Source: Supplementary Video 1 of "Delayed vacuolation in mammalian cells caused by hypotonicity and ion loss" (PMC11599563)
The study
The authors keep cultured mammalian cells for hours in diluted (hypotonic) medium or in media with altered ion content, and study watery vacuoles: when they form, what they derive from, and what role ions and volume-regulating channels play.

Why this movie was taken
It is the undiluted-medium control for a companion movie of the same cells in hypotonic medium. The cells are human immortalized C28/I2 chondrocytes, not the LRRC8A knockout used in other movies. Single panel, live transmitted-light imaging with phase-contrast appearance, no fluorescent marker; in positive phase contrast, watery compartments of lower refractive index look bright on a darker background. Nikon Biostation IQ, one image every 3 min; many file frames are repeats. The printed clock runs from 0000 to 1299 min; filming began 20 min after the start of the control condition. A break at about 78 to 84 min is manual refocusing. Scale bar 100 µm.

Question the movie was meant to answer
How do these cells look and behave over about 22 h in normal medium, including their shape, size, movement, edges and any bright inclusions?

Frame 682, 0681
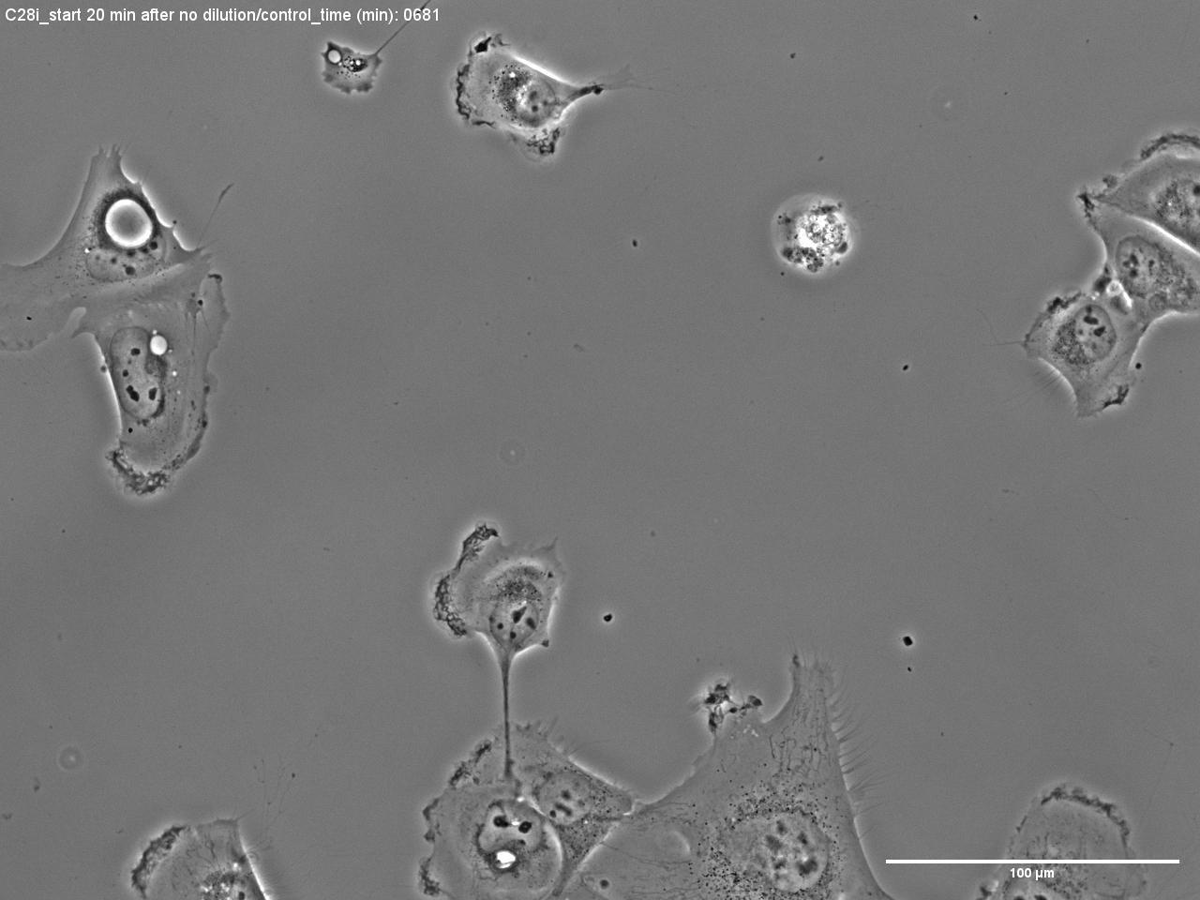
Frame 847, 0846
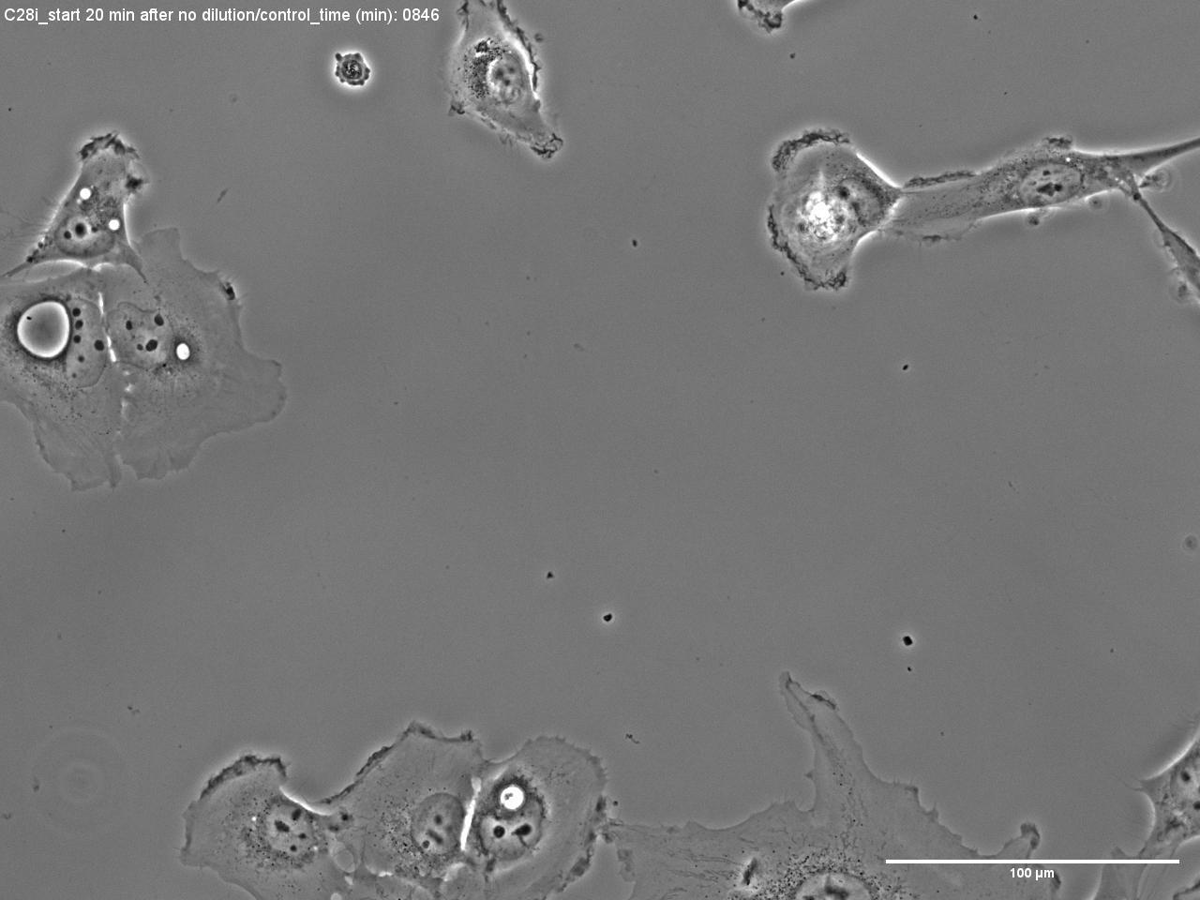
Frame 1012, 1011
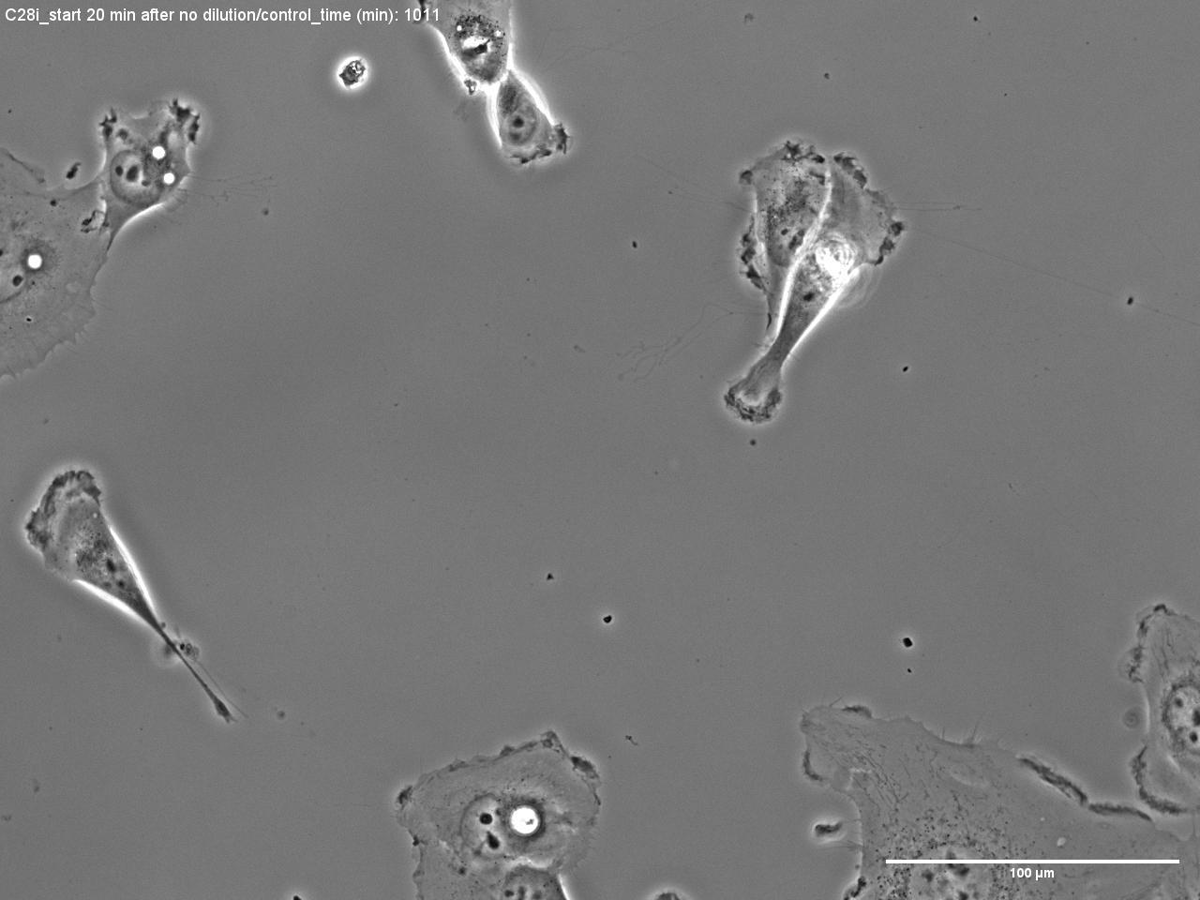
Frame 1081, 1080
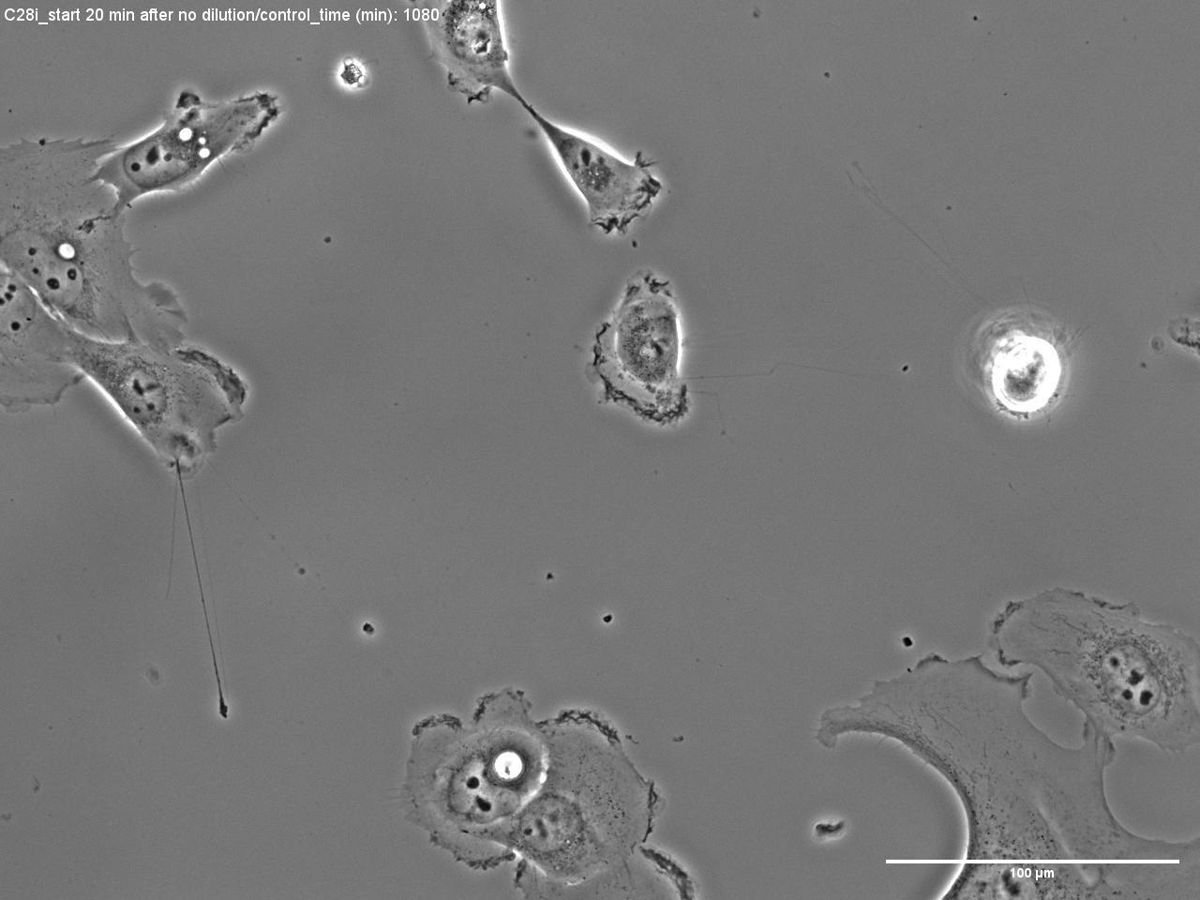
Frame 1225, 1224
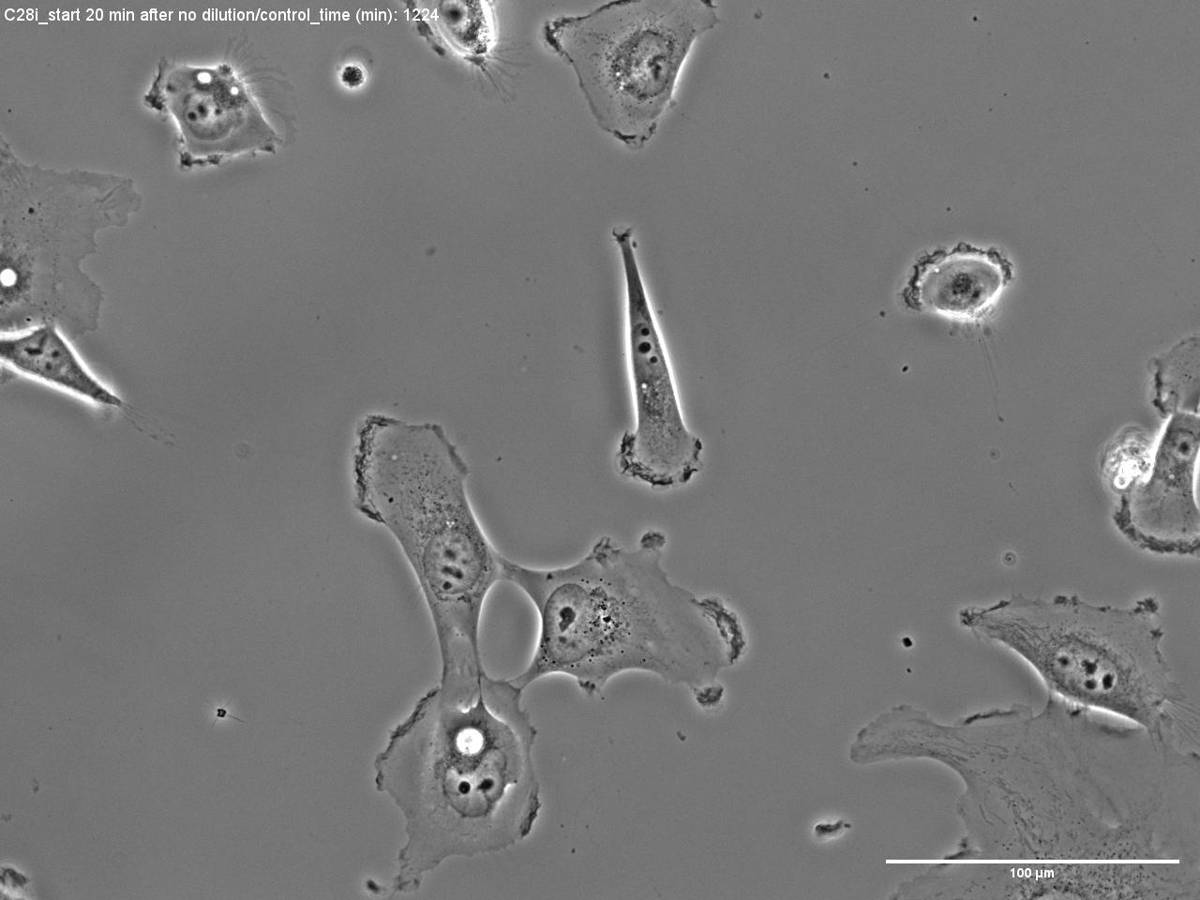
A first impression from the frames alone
A single vacuole grows from a speck to about 9 µm over roughly 7.5 h in undiluted medium, then holds its size. Seen: a bright speck beside the nucleus at about 549 min measures about 2 µm at 555, 3.5 at 630, 5 at 675, 7.5 at 825 and 9 near 1000 min. It rounds as it grows and stays about 9 µm until 1299 while its host crawls and changes neighbours. As a sphere, its volume rises about 90-fold, from about 4 to about 380 µm³, and growth slows before it stops. Flattening of the host cannot easily mimic this, because the vacuole gains size and roundness together. Inference: fluid or membrane is added for hours and then balanced or switched off. One compartment grows while the rest of the cell shows no obvious swelling, so a slow local route to a large vacuole exists without an osmotic drop. The growth law could separate steady inflow across the membrane from stepwise fusion.

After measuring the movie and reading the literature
One vacuole swells, clears, then slightly shrinks
In ordinary medium, one human cartilage-line cell builds a single bubble-like vacuole beside its nucleus over about nine hours: it starts as a small lobed body with visible contents, becomes clear and round, swells to about 9 µm, and then appears to shrink a little.

What cannot be tested here comes first: the movie has no marker, so cargo, compartment identity and inflow are untested, and the event is one vacuole in one cell.

A cell with a lobed nucleus, in undiluted medium, acquires a large perinuclear vacuole. I followed it from 550 to 1300, with two stretches cut by the frame edge. Its bright core has an equivalent diameter near 2 µm at 549-560 min, 4.7 at 665-685, 7.6 at 815-835, 8.7 near 1000 and 9.2 at 1115-1135. An independent edge measurement agrees in the round phase. The main growth is real.

Two parts of the first reading need changing. First, this is not a simple sphere enlarging from a speck. Bright material appears at 544-550 against a dark body at the edge of the nucleus. By 622-664 one outline holds a bright lobe, a grey lobe and a dark granule; by 676-709 a septum separates two bright lobes. From 652 to 700 the outline stays near 6 µm while the bright core rises from 3.8 to 5.3 µm. Part of the growth is thus clearing inside a body already present, and the 90-fold volume rise is unreliable. The lobes have become one by about 742, but the frame edge hides how. Dark granules then move in the lumen, and small bright bodies touch the rim at 793-829. Second, size is not held: it rises until about 1130, then falls from 9.4 to 8.7 µm. That fall is weak (r -0.44), and neighbouring bright edges or host shape could contribute.

My preferred explanation, at about even odds, is a degradative or endocytic body that clears, coalesces and swells. Fusion of macropinosomes is the main rival and is not excluded. A saturating curve fits the bright core well (R2 0.985), but this cannot separate inflow from fusion.

In the same movie, 6 of 16 other vacuole track fragments also gained at least 0.5 µm, so slow growth is not unique; none covered this range. No match appeared in 0 of 13 tracks of the LRRC8A-knockout control or in the 24 longest of 236 hypotonic tracks. With one event, nothing follows about LRRC8A.

The legend of this movie already reports a single, huge, perinuclear vacuole in some cells; I found no account of its growth in the parts read. Fusion-driven giant vacuoles are known under Ras or drug treatment. What remains new is the time course and compound origin of one example. Dextran, LAMP1 and a cargo dye would test it.

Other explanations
1. Macropinosome that fails to shrink and grows by fusion (about 30%). For: ruffling cells; lobes and bright bodies contacting the rim. Against: appears at a dark body by the nucleus, not visibly at a ruffle, and holds material. Cannot be excluded.
2. Steady inflow into one simple vesicle (about 10%). For: smooth growth after 830; saturating exponential fit R2 0.985 against power law 0.965. Against: compound before 712. The fit uses the bright core across clipped gaps, so it cannot decide mechanism.
3. Fluid in a cleft of the lobed nucleus, or a micronuclear or perinuclear swelling (about 8%). For: starts at a nuclear notch. Against: later a separate sphere beside the nucleus.
4. Focus, host thickness or threshold (about 2% for the main growth; more likely for the final decline). Against: rising at three thresholds in the growth phase and by edge; surrounding halo stays at 65-73 grey levels. For: dips at about 807, 1090 and 1150 near bright edges or rim notches; host area was not measured and the debris control failed.

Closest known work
Nearest opened: PMC11599563 (source): reports the single huge perinuclear vacuole in this movie. Left as new: its time course and compound origin, in one cell.
PMC4329815 (opened, passages): phase-lucent vacuoles enlarge as macropinosomes coalesce and acquire Rab7/LAMP1. Same: large bright vacuoles enlarging. Differs: drug or Ras induced, many vacuoles, cell death.
PMC8261248 (opened, passages): review; macropinosomes that fuse with each other form giant vacuoles instead of shrinking. Differs: a death pathway.
PMC8610251 (abstract only): lysosome enlargement by coalescence under PIKfyve inhibition. Differs: inhibitor.
PMC9203271 (abstract only): macropinosome shrinkage by ion efflux; the opposite direction.
PMC7822940 (abstract only): pH of entotic vacuoles; whole internalized cells.

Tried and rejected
Identity swap: rejected by linking and image series, apart from the two edge-clipped stretches. Threshold artefact for the main growth: rejected. One growth law: not accepted. Step test: the largest area jumps (552-558, 606, 744, 807-813) are early thresholding, a gap, or rim notches, not clean fusion events. Backward links before 547 are unreliable. The first multi-track script returned nothing and was rerun. Envelope values at 550-562 and 706 leak and were discarded. Debris focus control failed: the window was not locked to the fixed dot. My earlier statement that other vacuoles mostly keep their size was too strong (9 of 16 fragments).

